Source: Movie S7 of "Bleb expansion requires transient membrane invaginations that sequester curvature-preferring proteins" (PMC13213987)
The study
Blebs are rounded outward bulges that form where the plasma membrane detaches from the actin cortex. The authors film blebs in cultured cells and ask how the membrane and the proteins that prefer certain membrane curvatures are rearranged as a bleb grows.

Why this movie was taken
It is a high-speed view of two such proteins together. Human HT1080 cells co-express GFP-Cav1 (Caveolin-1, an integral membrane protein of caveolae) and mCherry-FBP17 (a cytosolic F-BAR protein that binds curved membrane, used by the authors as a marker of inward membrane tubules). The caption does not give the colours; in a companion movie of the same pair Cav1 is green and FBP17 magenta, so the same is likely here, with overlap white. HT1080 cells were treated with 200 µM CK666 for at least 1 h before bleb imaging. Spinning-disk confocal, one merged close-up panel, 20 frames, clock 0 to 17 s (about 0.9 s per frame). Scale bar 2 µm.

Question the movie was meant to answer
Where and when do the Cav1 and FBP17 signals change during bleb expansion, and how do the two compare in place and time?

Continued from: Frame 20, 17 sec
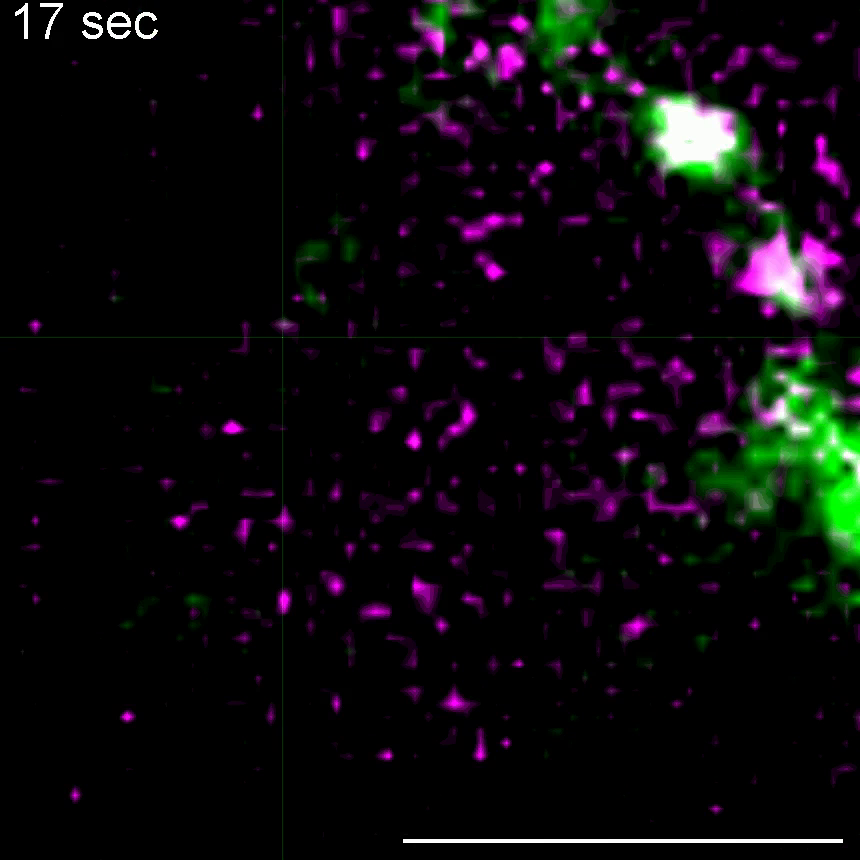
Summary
Blebs grow when cytoplasmic pressure pushes out membrane detached from actin cortex. Inward folds at the neck could store area or take up membrane drawn together there. Cav1 (channels assigned from the companion movie) stays with membrane, whereas FBP17 can also bind from the cytosol.

At 0 s Cav1 marks a patchy margin with little FBP17 overlap. By 2 s sparse FBP17, probably inflowing cytosol, fills a bulge, which reaches about 2 µm at 5 s and nearly 3 µm at 8 s (0.3–0.4 µm/s), then stops and holds its size to 17 s. As the bleb emerges, the Cav1 arc condenses: Cav1 on the upper patch rises at least 2.5-fold by 2 s, and on the smaller neighbour by 5 s. FBP17 overlap starts on the upper patch at 1 s and is strong by 3–4 s; the neighbour follows by 4–5 s and is mostly FBP17-dominant from 9 s. A weaker third site, at the upper end of the large cluster, gains FBP17 from 8 s and strengthens by 13 s. FBP17 rearranges within seconds but stays at the neck. Only sparse Cav1 appears on the bleb, and retraction is not seen.

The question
The movie answers partly. Both proteins increase mainly at the bleb base. Cav1 is there at 0 s, then concentrates into patches at 1–5 s while the arc beyond them thins. FBP17 accumulates on the same patches during expansion, reaches half its final level on the upper one about 1–2 s after Cav1 does, and stays enriched after growth stops (11, 14 and 17 s). The two therefore largely share place, with Cav1 leading slightly, although the ratio differs between patches and Cav1 declines on the neighbour while FBP17 rises. Distally, FBP17 looks diffuse, and Cav1 is limited to faint, intermittent clusters (5, 7 and 10–14 s, weakly to 17 s) without a continuous rim. This supports concentration of inward folds at the neck, but saturation, one focal plane, weak signal and the lack of a general membrane marker prevent measuring protein amounts, fold shape or flow.

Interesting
1. Cav1 patches condense and FBP17 joins them one after another. Folding may start at one point and spread along the neck, or tension may fall at different times. FBP17 is known to be recruited to caveolae and to favour clustered caveolar rosettes (PMC6925243), so early Cav1 clusters could seed it. The order is clear for this bleb, the cause uncertain. Filming many blebs with a membrane marker and tension probe, and with Cav1 depleted, would test this.

2. Neighbouring patches differ: at 17 s Cav1 borders an overlapping core on one, while FBP17 dominates the bleb-facing side of the other. Caveolae and FBP17 tubules could be adjoining domains. Confidence is moderate to low at this resolution; correlative electron microscopy or super-resolution imaging would show the structures.

3. FBP17 clusters and stays clustered after growth stops, despite CK666. In other cells CK666 left N-WASP accumulation at curved, FBP17-binding sites unchanged (PMC12864879), so clustering here may not need Arp2/3 activity, or inhibition may stall later steps such as fission. In the authors' bleaching movie of the same pair, FBP17 at a bleb base recovers most of its signal within about 6 s while Cav1 hardly recovers in 30 s. That fits exchanging FBP17 on a more stable Cav1 framework, and would explain rapid FBP17 reshuffling here. In the longer companion movie FBP17 fades from the base as the bleb retracts while Cav1 remains. Persistence over 17 s is clear; the Arp2/3 explanation is a guess. Comparing inactive CK689, dynamin inhibition and F-BAR mutants would separate these.

